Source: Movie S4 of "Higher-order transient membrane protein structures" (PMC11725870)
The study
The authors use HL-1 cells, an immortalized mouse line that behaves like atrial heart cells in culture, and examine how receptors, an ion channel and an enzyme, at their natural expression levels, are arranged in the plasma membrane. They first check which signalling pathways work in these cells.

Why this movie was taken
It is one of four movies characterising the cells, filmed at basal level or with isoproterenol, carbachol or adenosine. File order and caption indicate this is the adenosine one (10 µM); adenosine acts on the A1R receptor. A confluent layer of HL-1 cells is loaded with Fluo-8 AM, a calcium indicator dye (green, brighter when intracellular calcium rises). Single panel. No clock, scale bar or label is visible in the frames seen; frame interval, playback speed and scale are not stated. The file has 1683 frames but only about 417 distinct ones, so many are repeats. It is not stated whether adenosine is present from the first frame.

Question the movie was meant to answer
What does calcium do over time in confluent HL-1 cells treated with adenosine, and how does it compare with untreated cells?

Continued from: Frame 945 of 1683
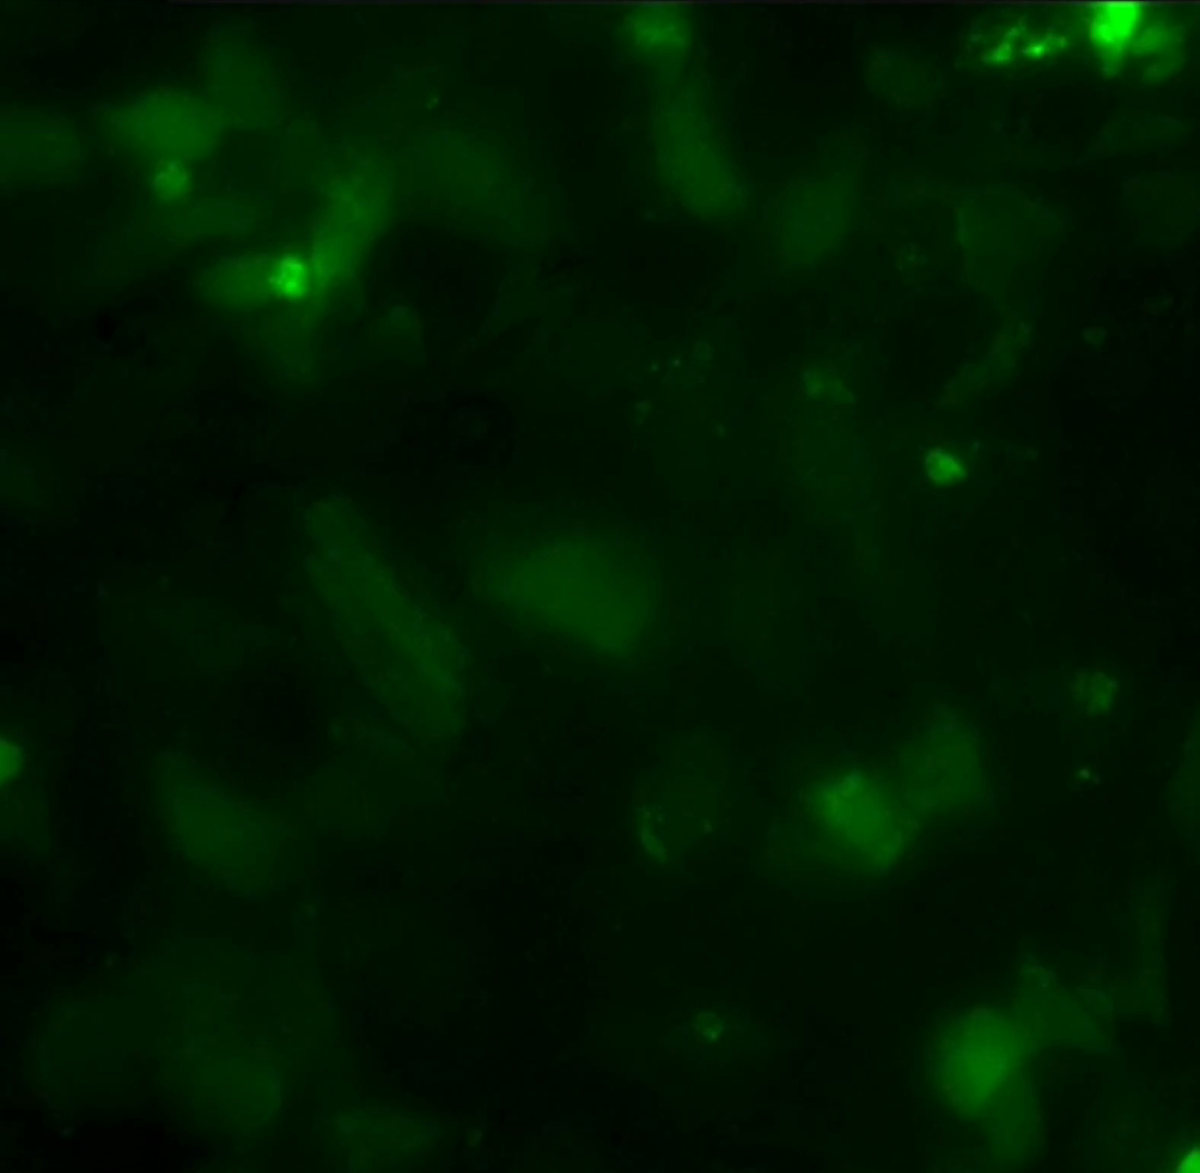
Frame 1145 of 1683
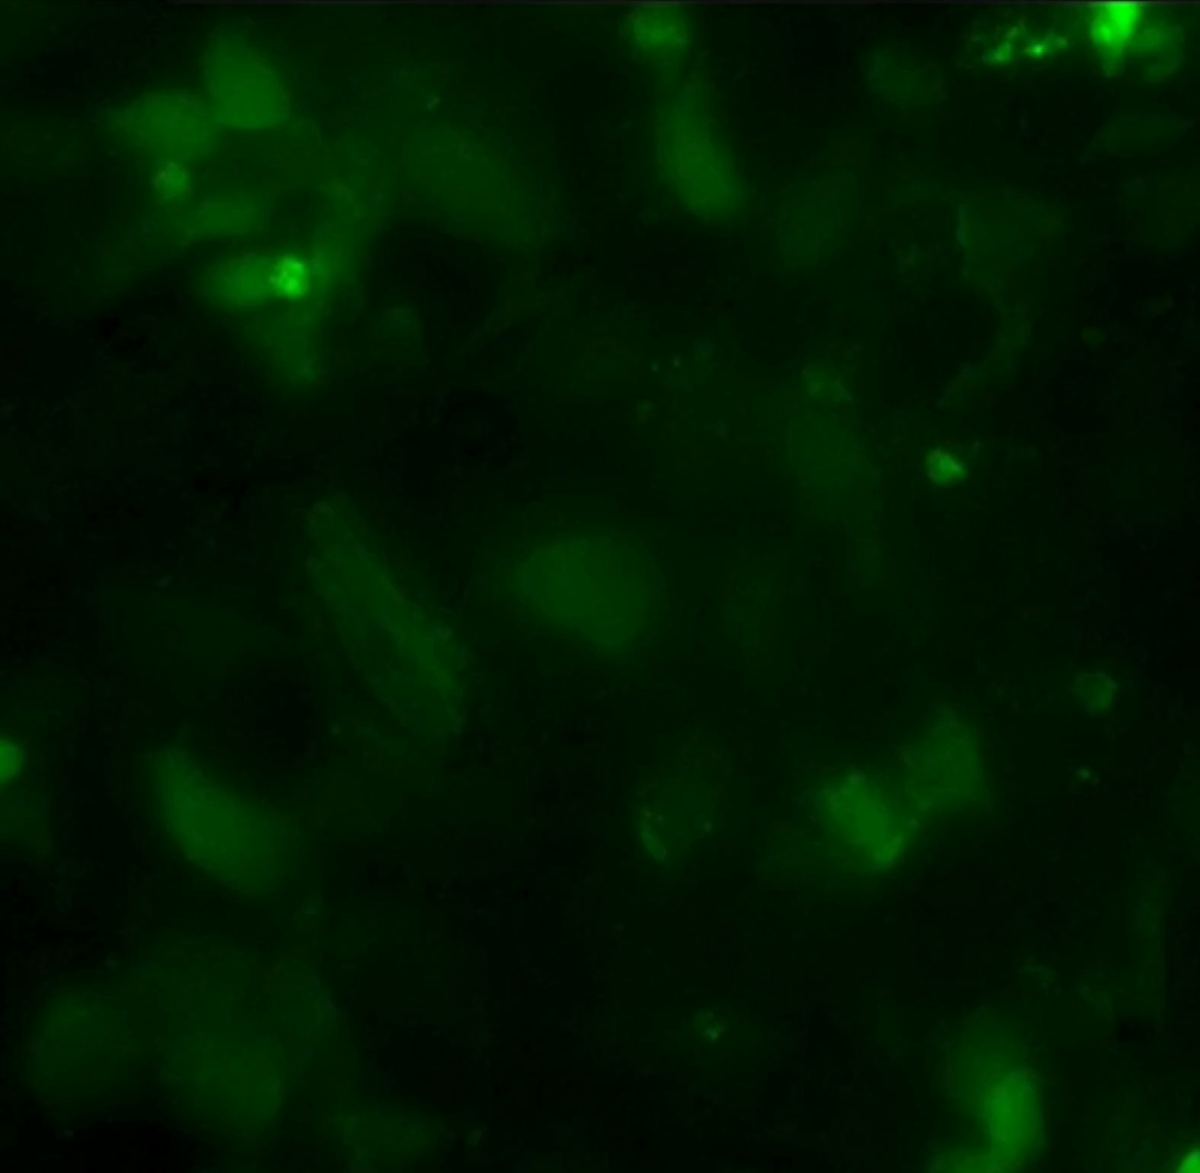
Calcium release passes to another neighbour at lower right as the first responders recover. The angular cell returns close to baseline by about frame 1084 and the rounded cell fades more slowly. The cell below the rounded one, faintly raised at frame 945, is near its peak by about frame 1018 and still high at frame 1145. The bottom-right corner cell peaks near frame 1021 and then declines. Successive responses in touching cells strengthen the case for a local messenger, perhaps IP3 through gap junctions, although independent oscillators could still produce this order. In the touching pair above, the first responder peaks near frame 1000 and starts to clear while its partner stays almost unchanged.

At upper left, the cell left of the cluster peaks near frame 1045 and another toward the top near frame 1093, while the elongated cell beside the cluster clears its calcium. At lower left, a spindle-shaped cell and the outer cell of the group below climb late. The outer cell is probably the earlier responder, now in a second cycle.

A small cell above the centre rises and falls around frame 1048, its whole event about 150 frames, so duration varies widely between cells. The layer drifts slightly down with no shared rise, now more than 500 frames since the last: coupled beating is in a long pause while slow store release goes on.

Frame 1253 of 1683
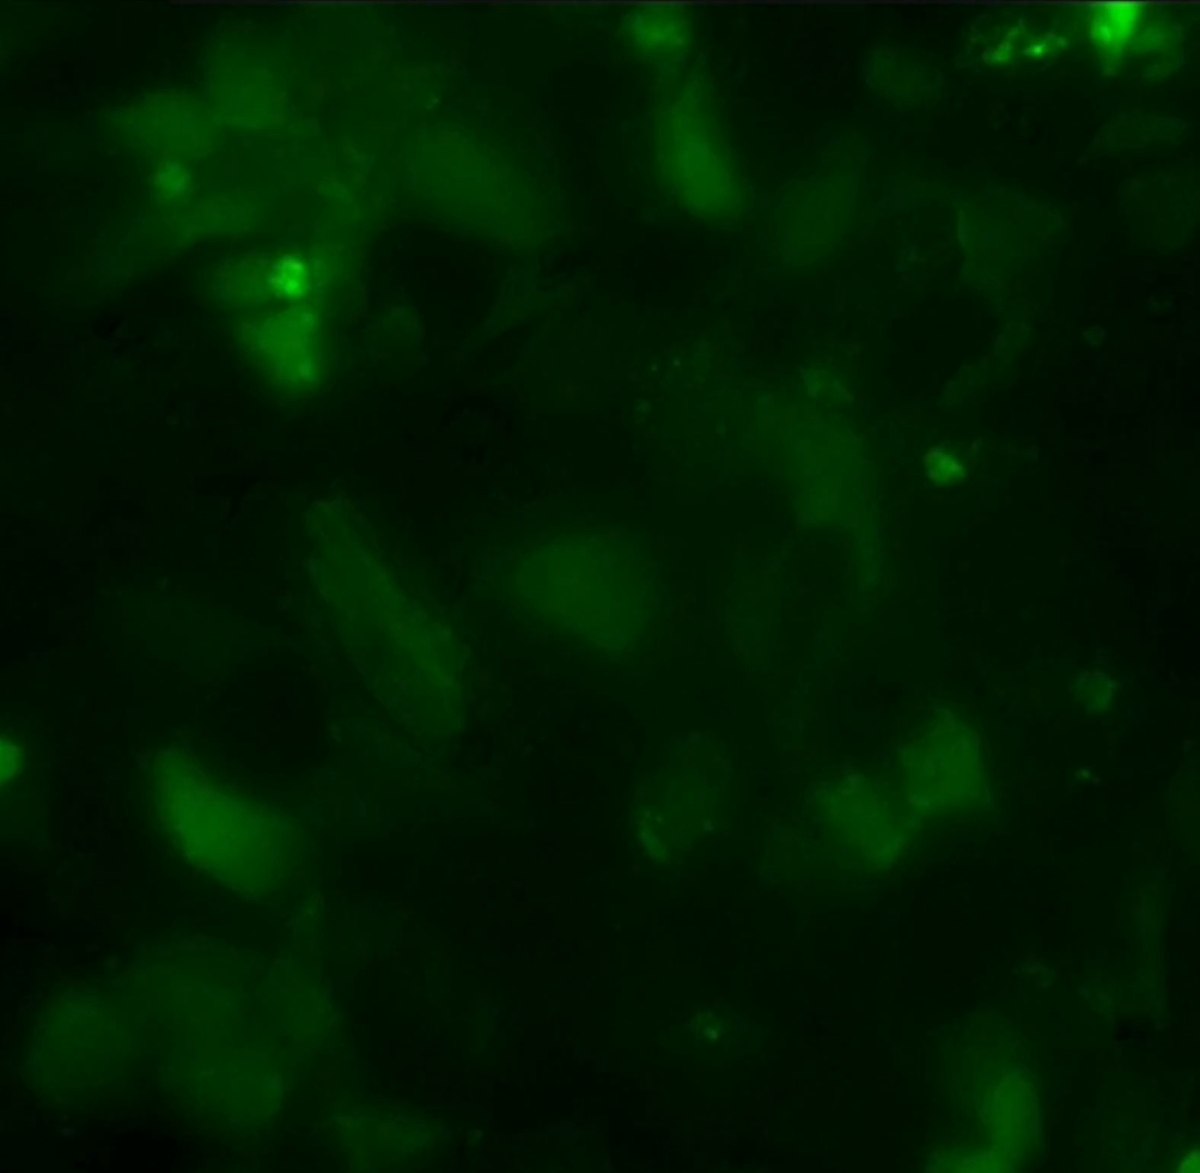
The whole layer raises calcium together again at about frame 1190, ending a pause of some 590 frames, more than twice the previous interval. About 95% of the field brightens within roughly 30 frames, by nearly 10%, the largest shared rise so far. Its near-simultaneous onset across cells that do not otherwise respond points to a conducted beat, so the layer is still coupled and excitable; what has changed is how seldom it fires. That is the pattern expected if GIRK current holds the membrane negative, although this movie alone cannot assign the cause. By frame 1253 the layer has not begun to recover.

Several slow responders accelerate with this beat. The triangular cell below the upper-left cluster had been creeping up since about frame 1114 and now climbs steeply, reaching its half-rise near frame 1219. A tapered cell right of centre and the lower-left spindle cell also step up. Calcium entering during the beat could be feeding release already under way.

The cell beside the cluster meanwhile clears its calcium, as does a rounded cell farther up. In the touching pair at lower right, the first responder fades while its partner begins to brighten, so any exchange between them is very slow or absent. The bottom-right responders also decline, so clearance continues in cells that released earlier.

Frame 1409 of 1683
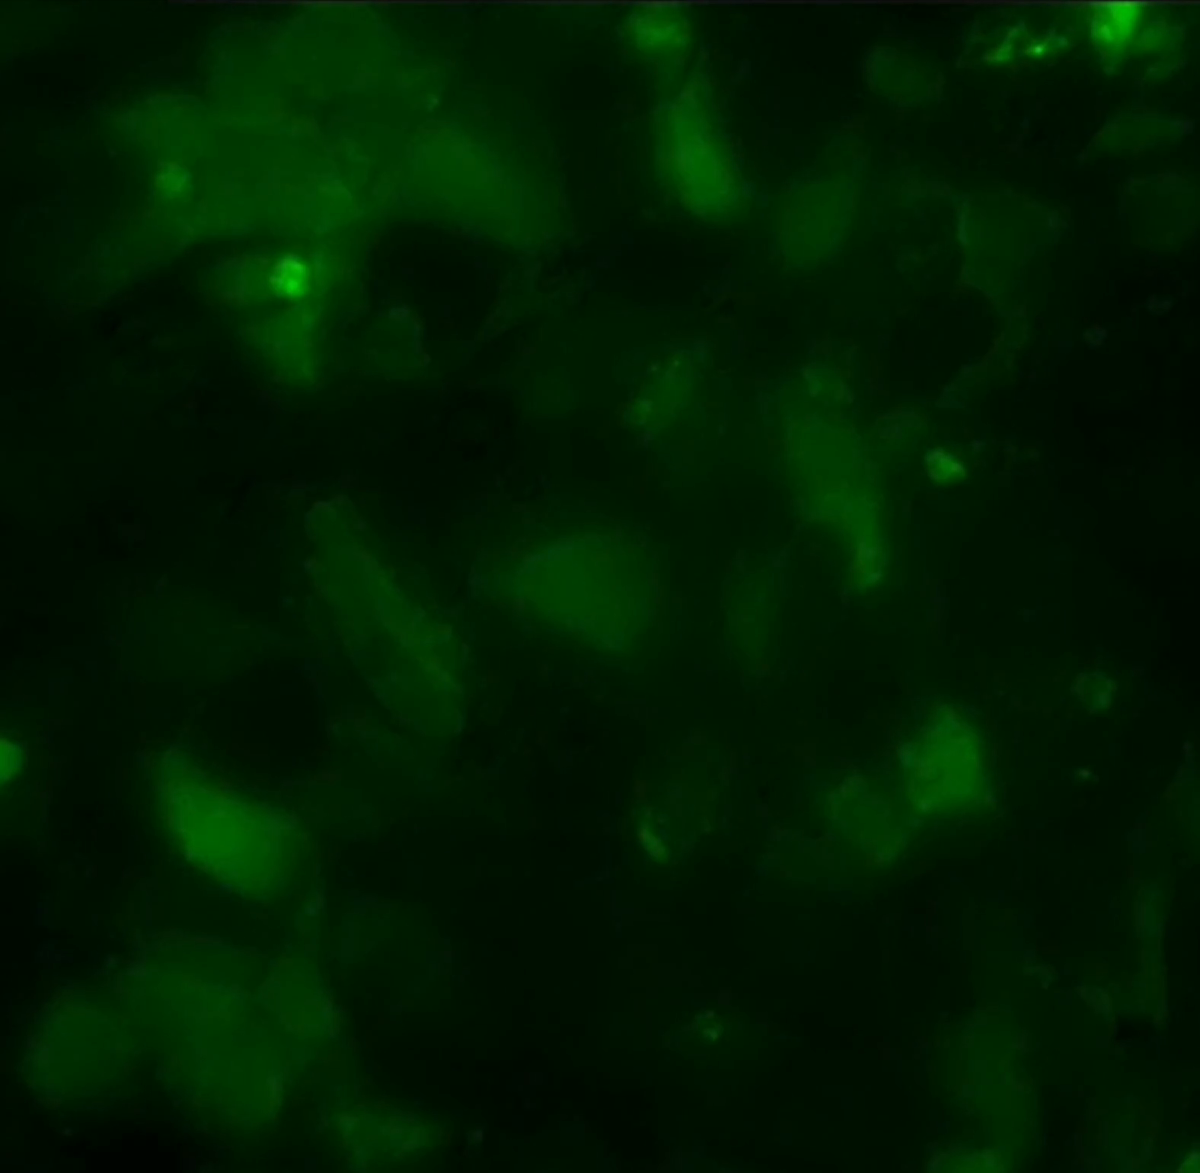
The layer holds the raised level set by the shared rise at frame 1190 instead of recovering, as it did after the first beats, so calcium entry or leak now matches removal, or free dye has increased. No new shared rise follows.

The triangular cell at upper left peaks near frame 1285 and then clears its calcium, about half recovered by frame 1390, while release builds slowly in the adjoining group above it. Several touching cells there, including one at the top edge, become broadly raised by frame 1409. This overlap fits a shared messenger or common trigger better than the scattered onsets elsewhere, although light from overlapping, out-of-focus cells would blur their boundaries and exaggerate the synchrony.

Above the centre, a cell marked until now only by fine granules raises calcium from about frame 1330 and is bright by frame 1393. Its cytoplasm responds around the granules, again pointing to dye held in organelles of a living cell. A small cell beside the triangular one brightens weakly and peaks near frame 1351, a shorter event than most.

In the lower-right touching pair, one cell dims as the other brightens. The tapered cell keeps rising; its lower end lies where the angular cell faded at the start, so this is probably a second response there. The bottom-right responder nears baseline.

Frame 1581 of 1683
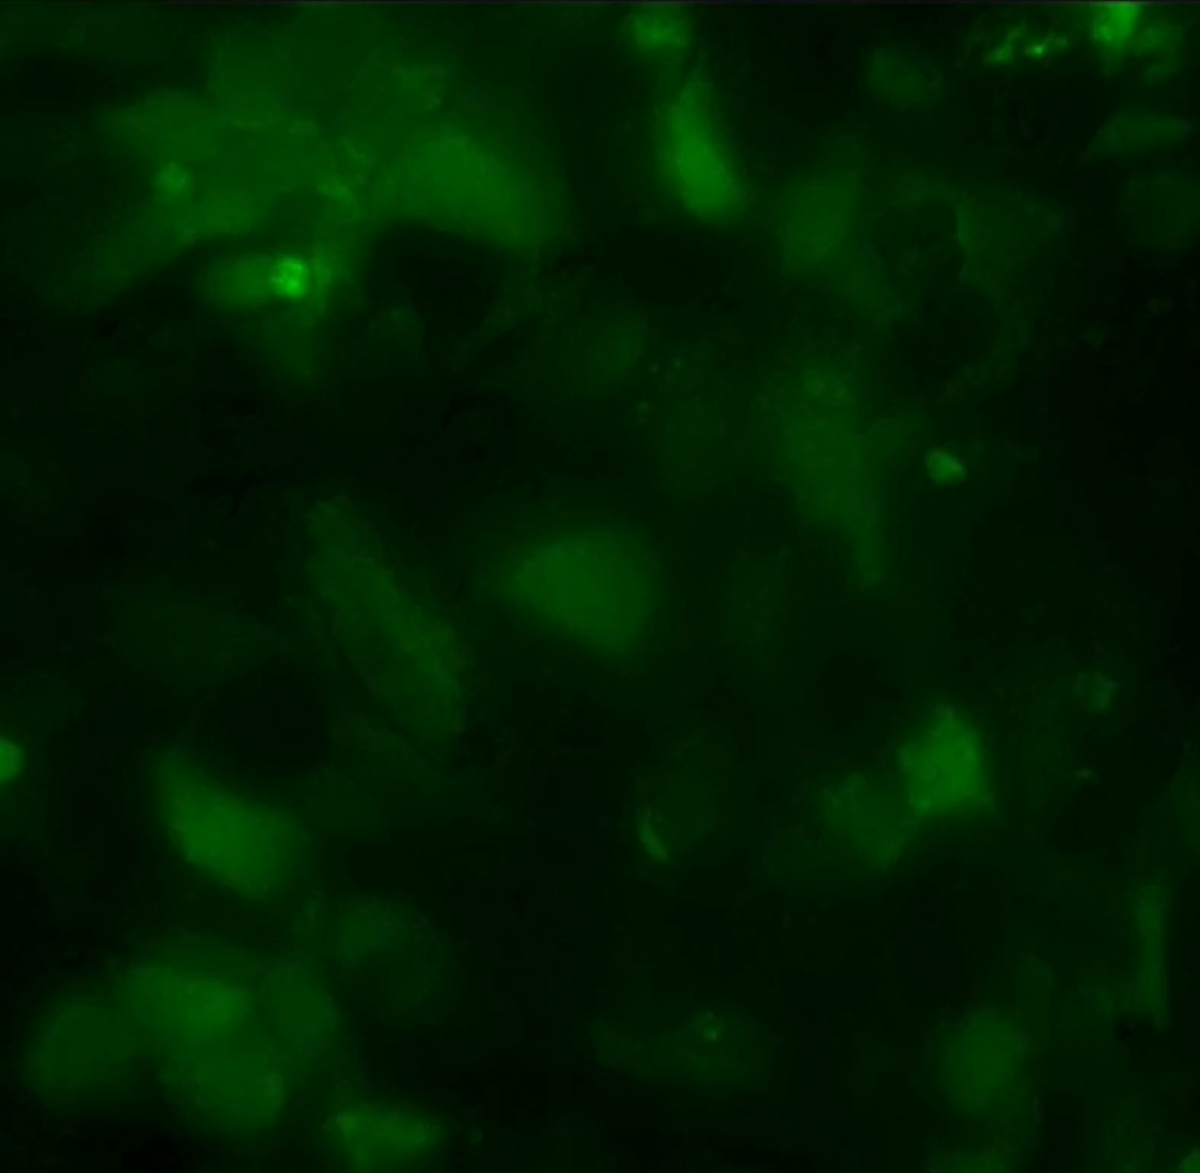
Calcium rises again over part of the layer from about frame 1522. Roughly a third of the field brightens together, mainly in the upper left, upper right and lower right, and the rest of the layer drifts up more gradually. This may be a beat that fails to recruit every cell, or several local groups releasing close in time; it is weaker and less uniform than the shared rise at frame 1190.

Clearance continues elsewhere. The granule-marked cell above the centre peaks near frame 1417, is half recovered by about frame 1498 and mostly so by frame 1540, about 200 frames after its onset. Its cytoplasm fades and the granules remain, which strengthens the case for compartment-trapped dye. The tapered cell right of centre clears from about frame 1450, while the triangular upper-left cell approaches baseline.

Release meanwhile builds in the large cell on the right side of the upper-left group and in the upper part of the lower-left group. A rounded cell at lower right brightens progressively from about frame 1495. The spindle cell near the bottom faintly brightens around its cluster again by frame 1581, more than 1,000 frames after its earlier response, so its stores can probably refill and release repeatedly.

The lower-right touching pair changes little, so their earlier exchange of roles is not a continuing alternation.

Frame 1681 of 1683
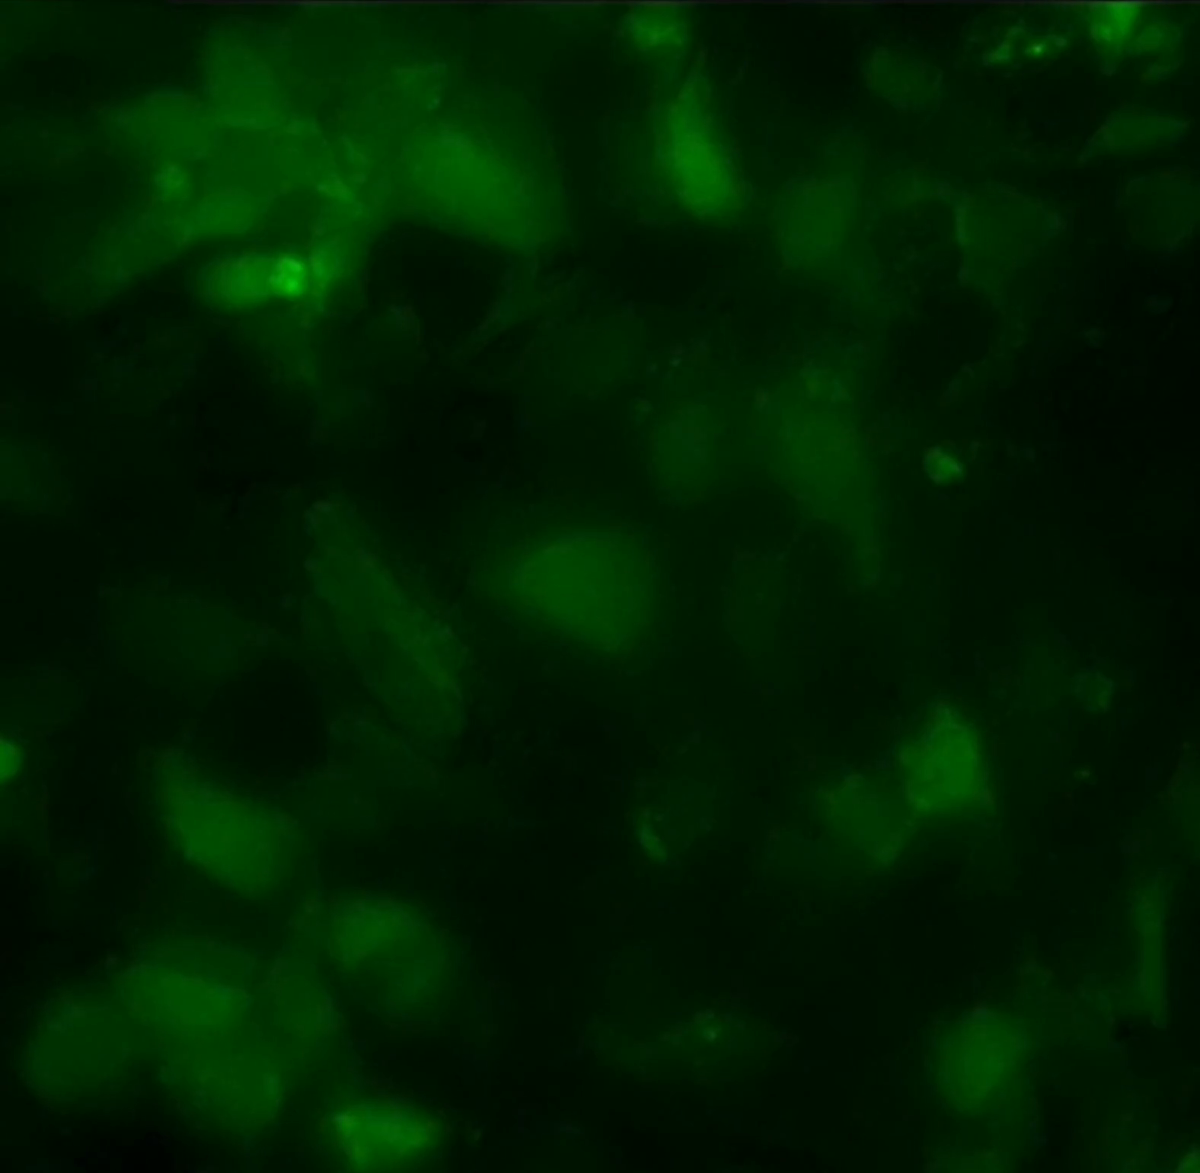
Calcium release is still starting in new cells as the movie ends. A rounded cell beside the lower-left group, faint at frame 1581, climbs steeply from about frame 1614 and is still rising at frame 1681. Its neighbours in that group were already raised and nearly hold steady, so a delayed messenger such as IP3 is possible, but so is an independent cycle. The signal is uneven within this cell, probably because of its thickness or an overlapping neighbour, and no wave crosses it.

The bottom-edge cell also brightens late, its second response. At upper left, the cytoplasm beside the granular cluster rises again, consistent with refilled stores. The rounded lower-right cell continues its slow climb, and a small cell left of the tapered one rises modestly. The layer as a whole keeps drifting upward without a distinct shared rise.

Two kinds of calcium signal have therefore run together. Small layer-wide beats came at about frames 24, 171, 333, 600 and 1190, with lengthening intervals, and none as complete has followed in the last 490 frames. Larger, slower, cell-confined release continued throughout. A1R activation could explain the rarer beats, since it restrains electrical firing, while leaving IP3-type store release free to continue.

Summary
HL-1 cells raise cytosolic calcium by entry through membrane channels and release from stores, then lower it with SERCA, the sodium-calcium exchanger and the plasma-membrane pump. Two patterns run together here. Small shared rises, about 7 to 10% of the resting signal, lift nearly the whole layer at about frames 24, 171, 333, 600 and 1190, with no resolved travelling front; these are probably coupled beats. Larger rises in single cells last from about 150 to several hundred frames, probably through store release, perhaps via IP3 receptors.

Slow activity passes among lower-left neighbours from about frame 244 to 781. By frame 945 it has started in the upper-left group and at lower right. Some cells respond again: the upper-right edge cell near frames 100 and 751, and the bottom-edge cell at lower left at frames 637 and 1681, so stores can probably refill. The layer recovers fully after the first beat and nearly so after the second, less after the next two and not after frame 1190, so more cells are raised at the end than at the start.

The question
The movie answers mostly. Under presumed adenosine, shared calcium oscillations persist but become rarer: successive intervals are about 147, 162, 267 and 590 frames, and only a partial rise (near frame 1522) follows in the remaining 490. In the untreated movie, shared rises come about every 120 frames; with isoproterenol about every 56 frames early on, and with carbachol two rises are about 500 frames apart. Slowing by adenosine, as the authors' caption states, is therefore supported if all movies play at the same rate, which is not stated. A1R opening GIRK channels and hyperpolarising atrial cells is the likely route (PMC4780064). The progressive lengthening could be the drug taking effect, but no addition is marked and there is one field per condition. Slow single-cell release is not suppressed; similar events appear in the carbachol movie.

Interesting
1. The shared rises are faint and nearly uniform over dim cells, yet bright granular clusters do not scale with them, which argues against lamp flicker. Some of the signal may be out-of-focus light, and an additive optical offset is not fully excluded. Confidence: high that the rises occur, moderate that they are conducted beats. Test with simultaneous voltage imaging and gap-junction block.

2. Several slow responses begin or accelerate at a shared rise (frames 333 and 1190), though others start between them. Beats may push primed cells into larger release. Confidence: low. Test by pacing the layer and comparing onset times with shuffled ones.

3. Cytoplasmic signal rises in many cells late while granular clusters dim (frames 1, 945, 1681). Bleaching of trapped dye alongside rising calcium is plausible, but dye leaking into the cytosol could contribute. Confidence: high for the trend, low for the cause. Test with a ratiometric or genetically encoded indicator and lower light.

4. The cell beside the upper-right cluster brightens to near the display limit by about frame 337, holds to about frame 900, then declines below its starting level by frame 1681. This is the longest event seen, either slow but intact clearance or dye loss from a damaged cell. Confidence: high for the time course, low for the cause. Test with a viability dye.

